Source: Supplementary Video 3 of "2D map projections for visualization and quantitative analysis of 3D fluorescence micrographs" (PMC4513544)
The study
The authors present Map3-2D, software that unfolds surface information from 3D fluorescence image stacks onto one connected 2D map, as cartographers do for the Earth, and test it on artificial objects, lipid vesicles, yeast and mammalian cells.

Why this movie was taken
It applies height maps to nuclear shape in a living cell, probably an NRK (rat kidney) cell as in the related figure; the cell line is not stated for this movie. In that figure the cell expresses CD3δ-GFP, an endoplasmic reticulum (ER) membrane protein, imaged as confocal Z-stacks; the outer nuclear membrane is continuous with the ER, so the nuclear surface can be extracted from this signal. Greyscale rendering labelled "ER (half vertical cut)": ER signal. "Height color-coded" rendering and oval "Height map projection": distance of the surface from a reference ellipsoid, from -2.8 µm (violet/blue, indentation) through 0 (green) to 3.0 µm (red, protrusion). The layout changes during the movie. No clock or length scale bar is visible in the frames supplied; the time interval is not given, and some frames may be presentation steps rather than time points.

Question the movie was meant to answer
What is the shape of the nuclear surface relative to the reference ellipsoid, and does it change over time?

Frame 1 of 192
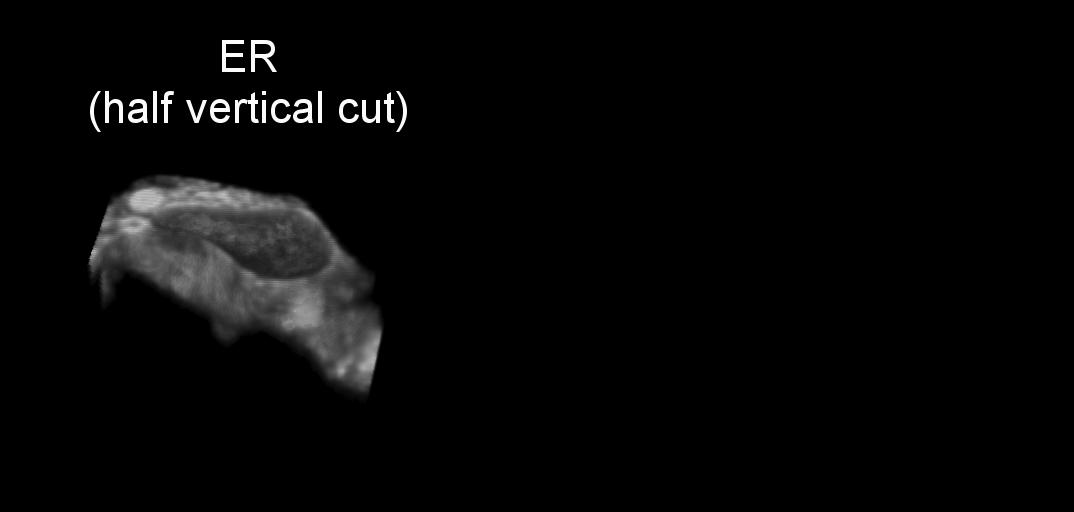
The nucleus of this living cell is intact and in interphase, and it is far from a smooth ellipsoid. In the cut volume it appears as a dark compartment enclosed by ER, because CD3δ-GFP, a membrane protein, labels the ER and the continuous outer nuclear membrane but is largely absent from the nuclear interior. The nucleus is thick and rounded at one end and tapers at the other, and its lower face bends inward beneath the tapered part, so the envelope already carries a broad concavity.

In other cells, nuclear shape reflects a balance: the lamina and chromatin resist deformation, while actin, microtubules and crowded organelles push or pull on the envelope, partly through LINC complexes. None of these is labelled here. The ER is dense around the nucleus, and two bright bodies, one solid and one ring-like, lie beside the tapered tip. They are probably local stacks or whorls of ER membrane, which overexpressed membrane proteins can induce, and whether they press on the nucleus cannot be told from one view.

The experiment will extract this envelope and measure its distance from a reference ellipsoid, asking where it is indented or protruding and whether that pattern is stable. A single frame shows shape but not dynamics.

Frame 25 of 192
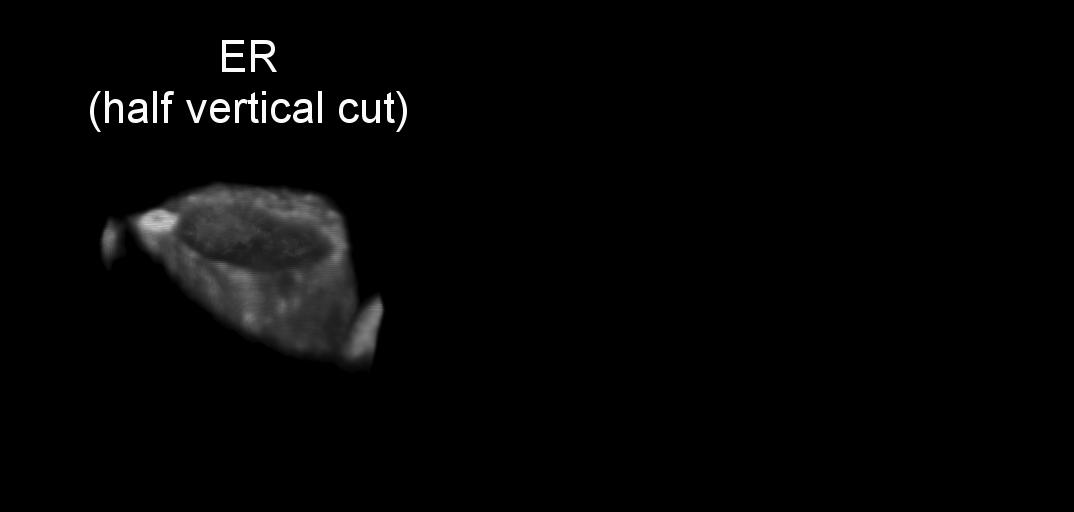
The nucleus is probably changing shape while the cell's ER and cytoplasm rearrange around it. Its long tapered profile becomes a blunter oval and the broad concavity beneath the taper flattens, but it does not simply smooth out. Past the middle of the interval a dent reappears in the lower face, and by frames 17 and 18 the nucleus has a waist, a second dip above and, for one frame, a sharp notch at its blunt end. One frame later most of this is gone, and by now the section is a smooth oval. Folding here is transient and can end abruptly.

The section of the cell also shrinks, mostly early. One bright ER body now sits against the nuclear end. Another lay against the lower edge near the opposite end until frame 16, with the dent forming beside it, yet it had left the section when the waist and notch were sharpest. That is a first hint that these bodies do not simply press the envelope in.

Cytoskeletal load on a compliant lamina and chromatin would fit, but because only one cut is visible, the nucleus rotating or sliding through it could mimic much of this. The full-surface height map is needed to separate deformation from reorientation.

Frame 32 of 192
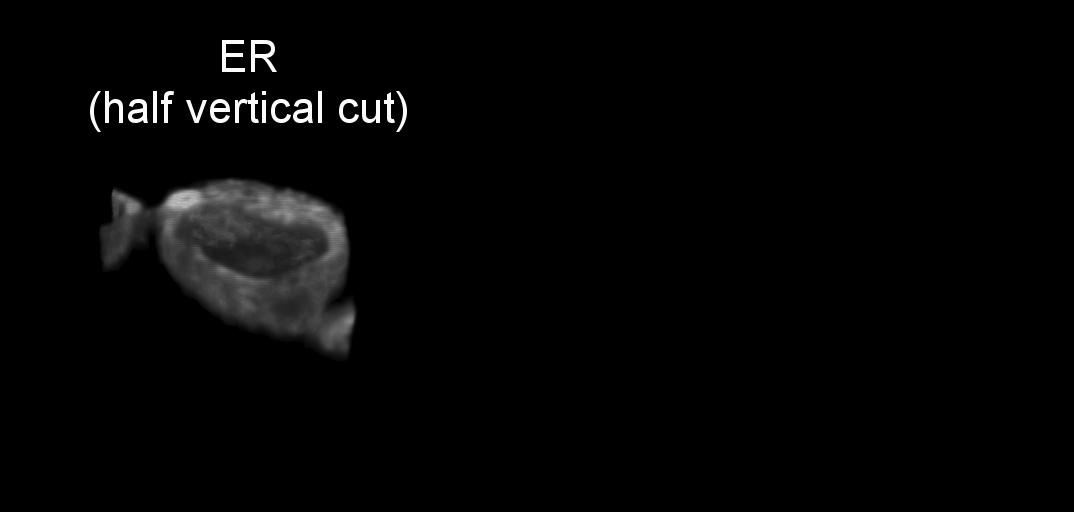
The nucleus keeps its blunt oval form while the ER around it shifts, so its surroundings change more than its overall shape. Early in the interval a bright strip of ER lies along the lower envelope beside a shallow dent. Both then fade, leaving a smoother, more convex lower face. A local load that comes and goes, resisted by lamina and chromatin, would explain this, but so would a small shift of the cut.

The bright ER body moves from beyond the nuclear tip onto its upper shoulder, and the pointed cytoplasm there becomes a rounded ER rim. The nuclear end shows no lasting deep dent, which weakens the idea that contact with this body strongly deforms it. A dim patch in the cytoplasm below the nucleus, clearest just before the end, is probably ER displaced by an unlabelled organelle or organelle cluster. The faint texture inside the nucleus is probably its far envelope seen through the half cut, not ER within it.

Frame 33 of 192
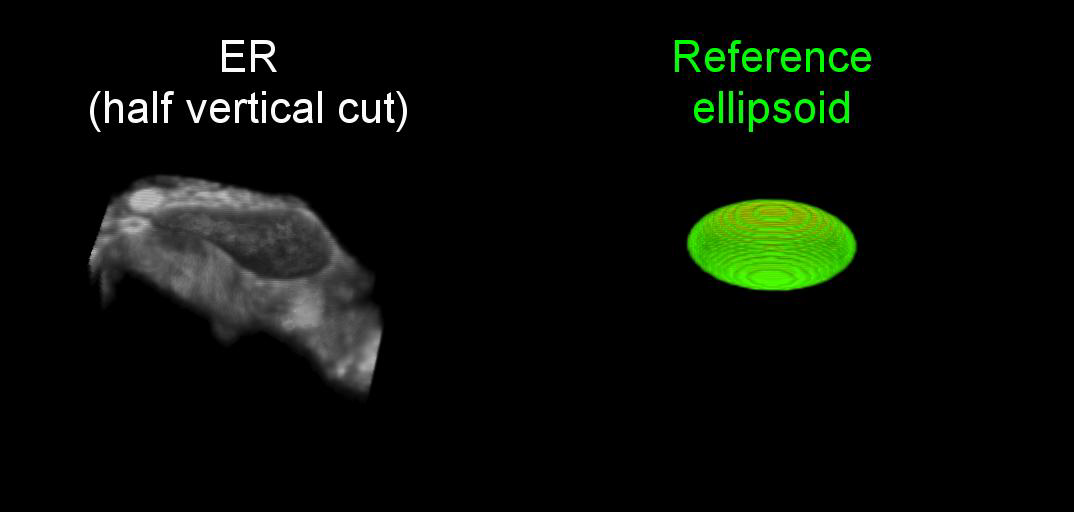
The cell has not changed at this step: the movie has returned to its starting time point. The nucleus is again thick at one end and tapered at the other, its lower face curves inward beneath the taper, and the solid and ring-like ER bodies are back beside the tip, all identical to the opening view. The concavity's return is therefore not elastic recovery by lamina and chromatin. The loss of the concavity in the earlier frames still stands, with the same doubt about reorientation.

The new smooth, flattened ellipsoid is a geometric baseline, not a nuclear membrane. The real envelope departs from such a form, and its inward-curving lower face should score as negative height, the thick end perhaps as positive. No heights are displayed yet, so what deforms the nucleus remains open.

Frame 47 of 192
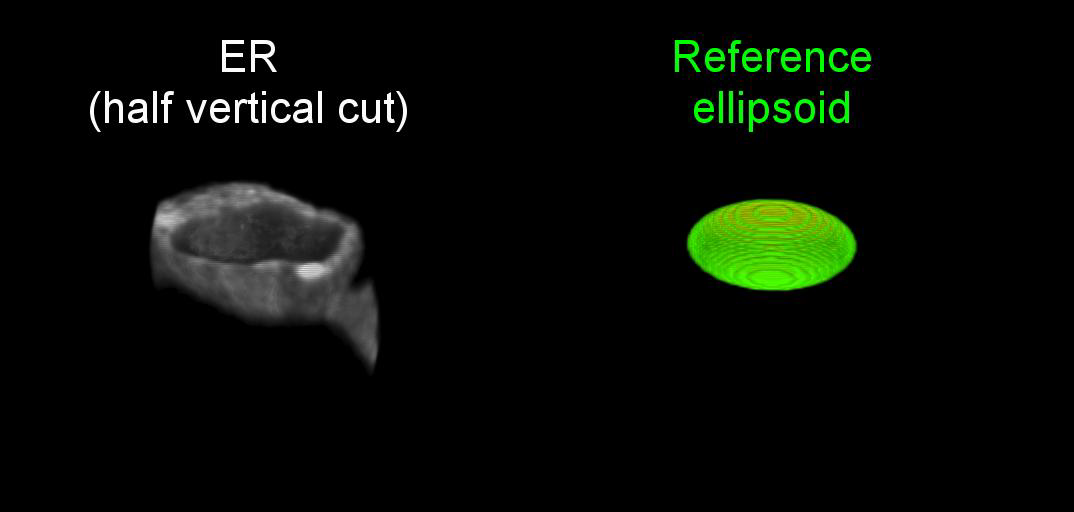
The nucleus goes through the same reshaping as before: the opening series is being replayed beside the ellipsoid, so this is a closer look and not independent confirmation. The broad concavity survives briefly, then is lost quickly as the tapered nucleus becomes a blunter oval with a nearly flat lower face. The section of the cell shrinks by about a tenth in the same step, so whole-cell movement or reorientation through the cut is as plausible as envelope deformation.

The nucleus then changes in smaller steps. A compact, bright ER body sits against its lower edge near one end and briefly extends away from the envelope. A dent forms beside this body, not directly beneath it, while the upper face dips slightly at that end. In the last step the cell section again shrinks by about a tenth, the body shortens and the dent becomes shallower. This fits poorly with the body simply pressing inward; cytoskeletal forces or local ER crowding, both unlabelled, could flex the lamina-supported envelope instead.

The ellipsoid stays fixed, so later height changes cannot come from a changing baseline, though nuclear rotation against it could still produce them.

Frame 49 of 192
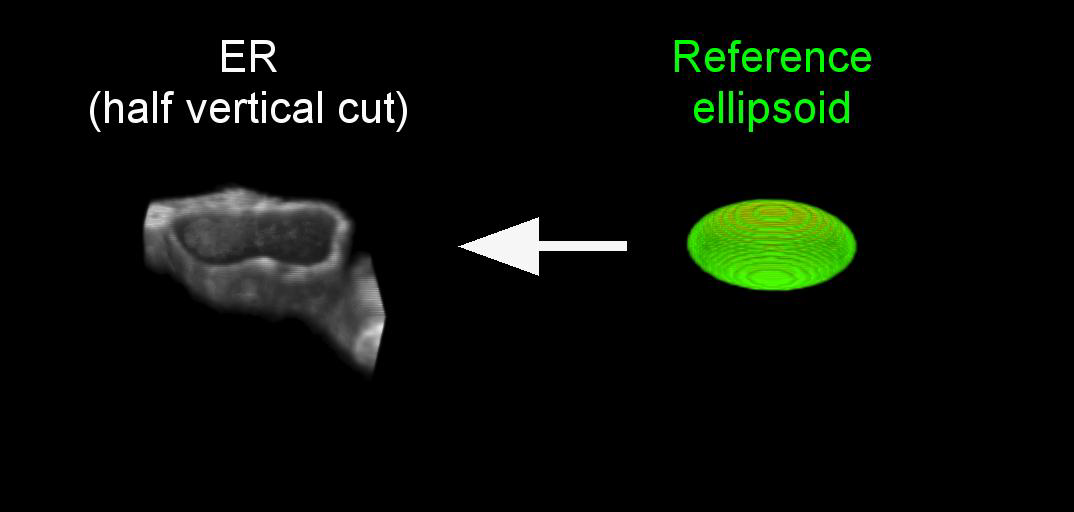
The nucleus now shows a waist: its lower face bends inward near the middle, and its upper face dips slightly, leaving two broad lobes where there had been a blunter oval. The compact ER body has left the lower edge near one end, yet the dent is deeper than two frames ago. This further weakens the idea that the body pushes the envelope in, at least within this section. A constricting band of actin or microtubules, or an unlabelled organelle, could create such a waist against lamina and chromatin resistance, but none is identified here. The far envelope inside the cut also changes shade near the waist, so the groove probably extends beyond the cut edge.

The cytoplasmic extension beyond the nucleus is now more broadly joined to the cell body and contains a bright, curved ER structure. The frame between repeats the earlier view exactly, so a time point is probably missing and the change is less sudden than it looks; reorientation through the cut could also contribute. The arrow marks comparison with the ellipsoid, not movement of the cell.

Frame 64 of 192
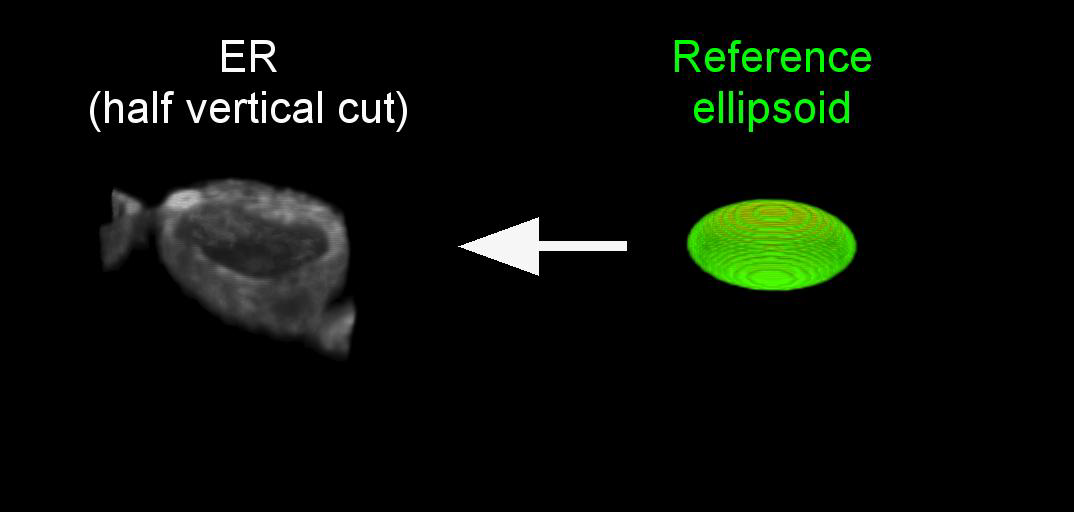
The nucleus first folds further, then loses its waist and becomes a smoother oval. In the first frame after the waist, its end beyond the waist also caves in sharply and the whole nucleus stretches along its length. One frame later the notch is gone and the lower indentation has broadened into a slanted flattening; the upper dip fades a frame or two after that, and the lower face rounds out more slowly. Release of an unlabelled cytoskeletal load, with lamina and chromatin restoring curvature, could produce such a sudden recovery, but so could the nucleus turning through the cut.

This is the later part of the opening series replayed: the brief bright ER strip beside a lower dent, the smoothing after it, and the ring-like ER body moving from the nuclear tip to its upper shoulder all recur. It therefore adds no independent support for a link between ER crowding and denting. The envelope beside that body still shows no lasting deep dent.

The ER-filled piece at the cell's lower end, which I called a cytoplasmic extension, now looks partly separated and may belong to a neighbouring cell.

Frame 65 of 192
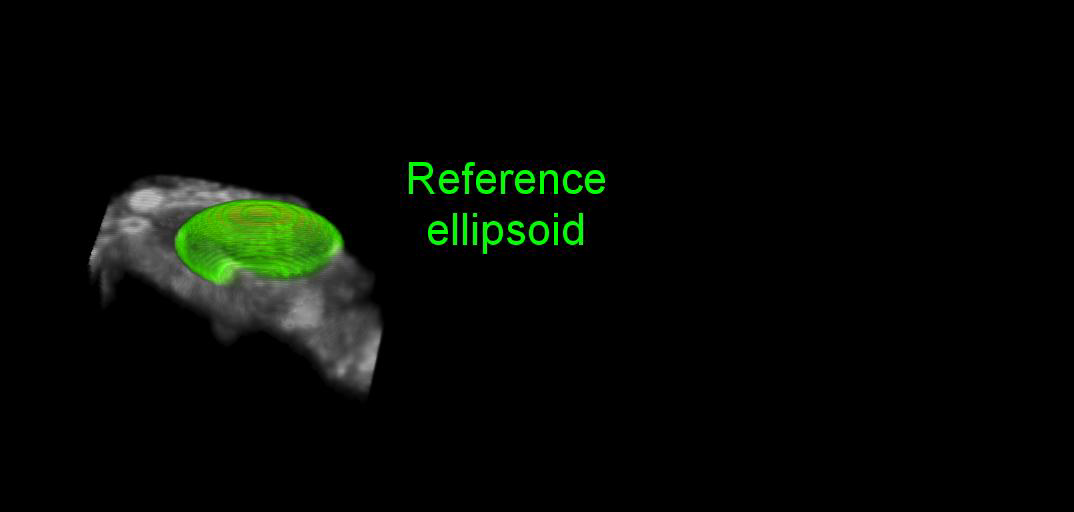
The cell itself has probably not changed. The series appears to be back at its opening time point for a second time, with the solid and ring-like ER bodies again beside the nuclear tip and the broad cell outline restored. So the sudden difference from the smooth oval nucleus is not a biological response.

What is new is that the reference ellipsoid now lies over the nucleus, giving a first look at where the envelope departs from it. The ellipsoid largely fills the nuclear compartment, but along its lower edge, toward the tapered side, it overlaps bright ER, and cytoplasm appears to cut into its outline. There the real envelope probably lies inside the ellipsoid, as expected for the inward-curving lower face, and should score as negative height. A smaller bright overlap at the thick end makes my earlier guess of positive height there less certain. Transparency and viewing angle limit both readings, and neither identifies the force shaping the envelope.

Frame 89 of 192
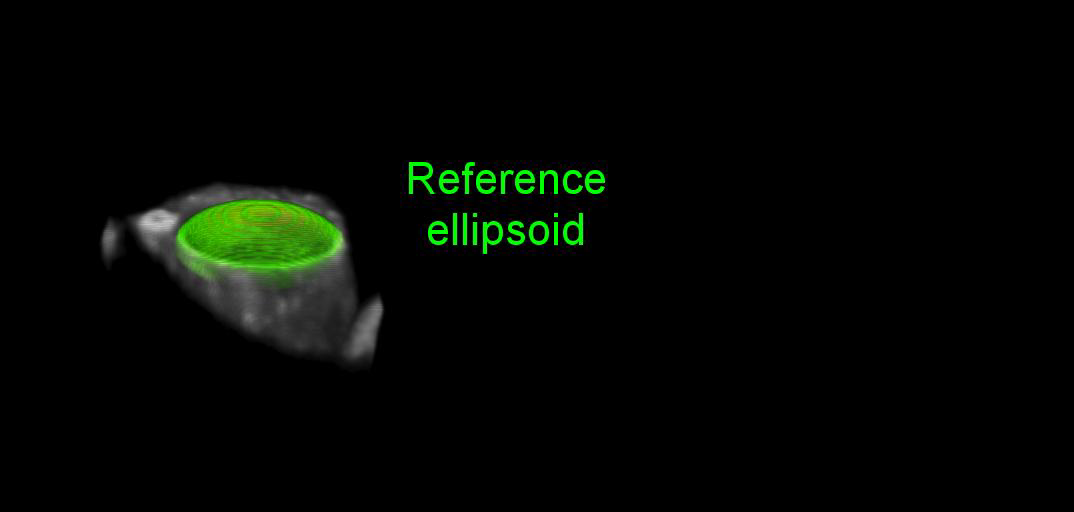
The nucleus goes through the opening series a third time, now against the fixed ellipsoid, so this gives a closer comparison but no independent confirmation. At first, a dark, ER-poor margin extends beyond the ellipsoid at the end facing the bright ER bodies, so the tapered tip probably protrudes there. It nearly disappears as ER closes up to the ellipsoid, then returns when the waist forms: for one frame dark nuclear margins reach beyond the ellipsoid at both ends, so the waisted nucleus is also stretched lengthwise. The margin closes again as the nucleus becomes a blunter oval.

Along the lower face, ER leaves part of the ellipsoid exposed near the tapered end, then a broader but changing central strip around the waist, then the end again before most is covered. The envelope therefore probably crosses the ellipsoid at shifting places, through local deformation by unlabelled cytoskeletal loads or through rotation; overlying ER could also hide the true surface.

The ER-filled piece at the cell's lower end is now set off by a notch above and a dim seam below. That suits my guess that it belongs to a neighbour, but the two still touch, so a connection remains possible.

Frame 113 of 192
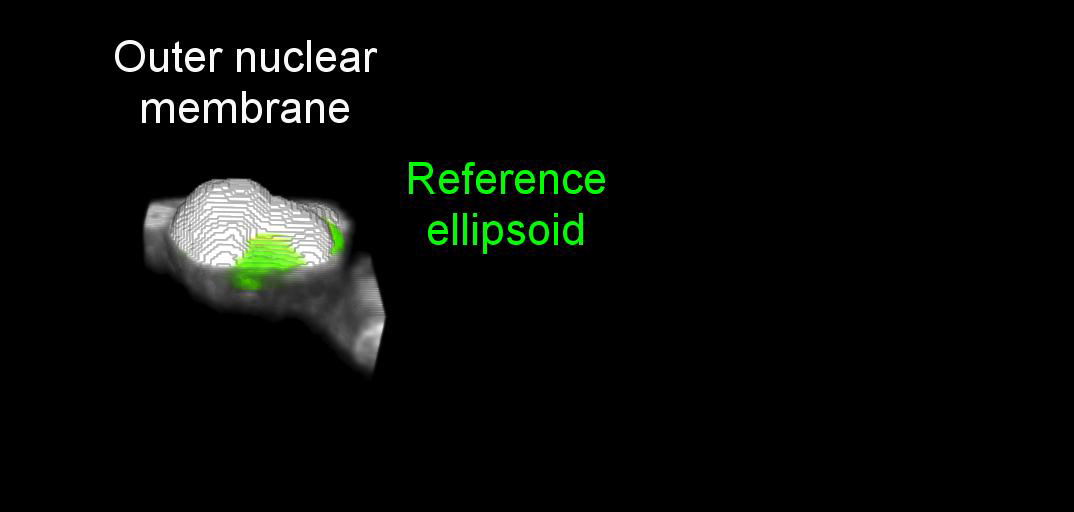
The nucleus is deeply lobed, and its envelope reshapes over this interval. Once the extracted outer nuclear membrane is added, in another return to the opening time point, the ellipsoid shows only where the envelope dips inside it. At first a deep saddle divides two lobes and runs down the near flank, confirming the predicted indentation. The saddle's upper part shrinks to a small pit, and for two frames a broad flank indentation reaches up toward the opposite end. The upper surface then fills into a dome, and the exposed flank indentation shrinks to a narrow strip at its lower edge before widening upward again. By now a groove separates a tall lobe from a lower one, with the flank dent near the middle. The indentation is thus reworked rather than steadily lost. This corrects my reading of a simple taper and a vanished concavity: the taper was a second lobe, and part of the indentation persists outside the cut.

The waist seen earlier at this time point is a three-dimensional groove. Rigid rotation alone explains this poorly, so deformation is likelier. Shifting cytoskeletal loads on a compliant lamina could cause it, but neither is labelled.

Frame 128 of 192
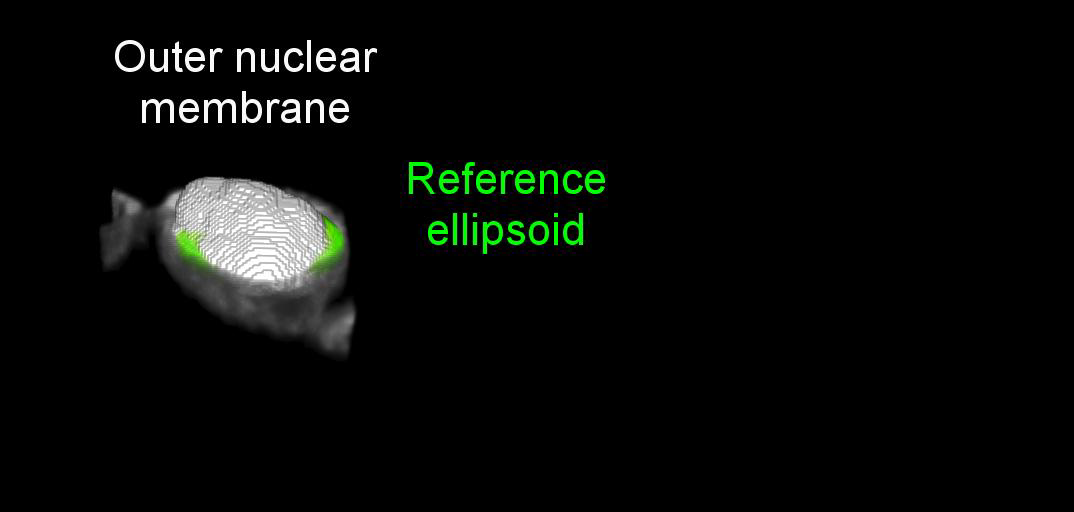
The nucleus first folds more deeply, then loses its mid-flank groove almost at once. In the first frame after the waist, the indentation doubles in exposed area and runs from the lower flank up over the end beyond the tall lobe, nearly cutting off the smaller lobe. One frame later only thin traces of the ellipsoid show through mid-flank, while a new shallow indentation appears beside the taller lobe, and the flank soon bulges outward. The opposite end stays indented for most of the interval, almost recovers, then dips inside the ellipsoid again. The taller lobe briefly makes the nucleus wedge-shaped before its upper surface lowers and becomes smoother.

By now the middle is convex and both visible ends lie inside the ellipsoid. This probably reflects redistribution of nuclear contents as a local load is released, with lamina and chromatin smoothing the sharp groove; a cytoskeletal source remains a guess. Filling of the groove is hard to explain by rigid rotation alone, although rotation could contribute to the shifting end indentations. The hidden far side prevents any test of volume conservation.

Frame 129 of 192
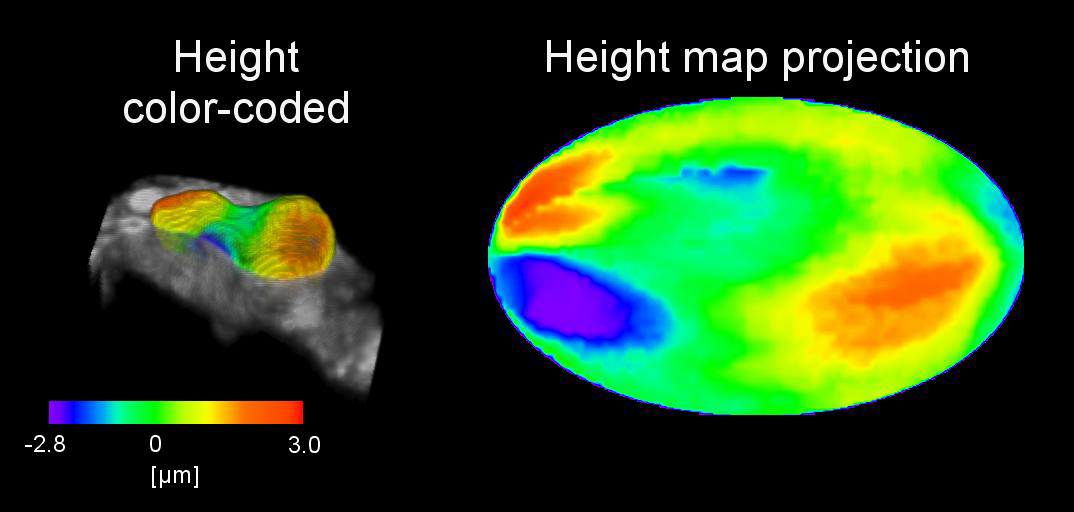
The nucleus has not changed shape in this step. The opening arrangement is back, with the solid and ring-like ER bodies beside the narrower lobe, but its surface now carries measured heights.

Both lobes protrude beyond the ellipsoid, the narrower one up to about 2.7 µm and the thick end about 1.8 µm, settling the doubt I raised when the ellipsoid was overlaid. The bridge between them lies roughly 1 µm inside the ellipsoid, and the envelope plunges inward beneath the narrower lobe. Over the whole surface, the map shows one broad indentation reaching about -2.7 µm directly beside the strongest protrusion, plus a smaller one near -1.9 µm with an abrupt edge, perhaps a fold that a single height cannot fully capture.

Such uneven relief suggests a localized load on the lamina and chromatin rather than uniform shrinkage, though its source is unlabelled. The ER bodies lie beside a protruding lobe, which argues against their simply denting it.

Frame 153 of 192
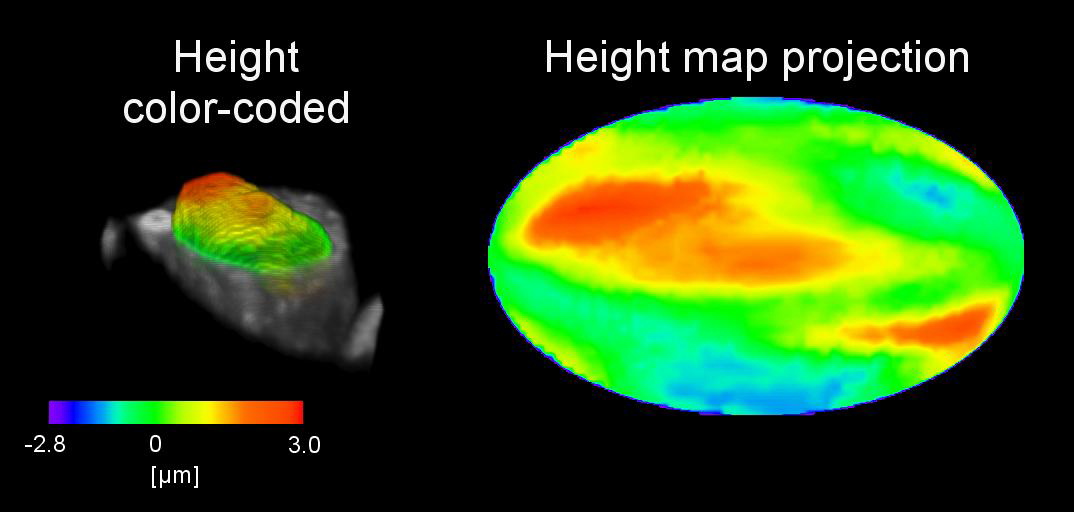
The nucleus changes in the depth of its folds as well as their position, and it does not relax steadily. The first indentation fades from about -2.7 to -1.9 µm within three frames, and a groove about -2.2 µm deep then opens at mid-flank. The surface is flattest by frames 136 and 137, with no indentation beyond about -1.8 µm. The flank groove then returns and largely persists while a ridge rises to about 2.7 µm beside it. A second groove, also near -2.2 µm, opens across that ridge as the waist forms. The flank groove then fills in one frame, from about -2 to -0.5 µm, while the opposite groove stays deep three frames longer before shallowing to about -1.3 µm. By now the deepest trough, near -1.5 µm, lies on the lower side.

Most grooves bottom out near -2.2 µm at the same two places, so a single height may not follow them to their true depth. Relief also jumps back and forth between some neighbouring frames, so sampling is coarse or the extraction noisy.

Unlabelled cytoskeletal loads could repeatedly bend a compliant lamina this way, displacing nuclear contents into the lobes. Some rotation is likely, but roughly allowing a rigid nucleus to turn and slide still leaves more than half of the map change. The tall lobe stays high as the grooves fill, so recovery is local and incomplete. The bright ER body borders a lobe's edge, not the deepest notch.

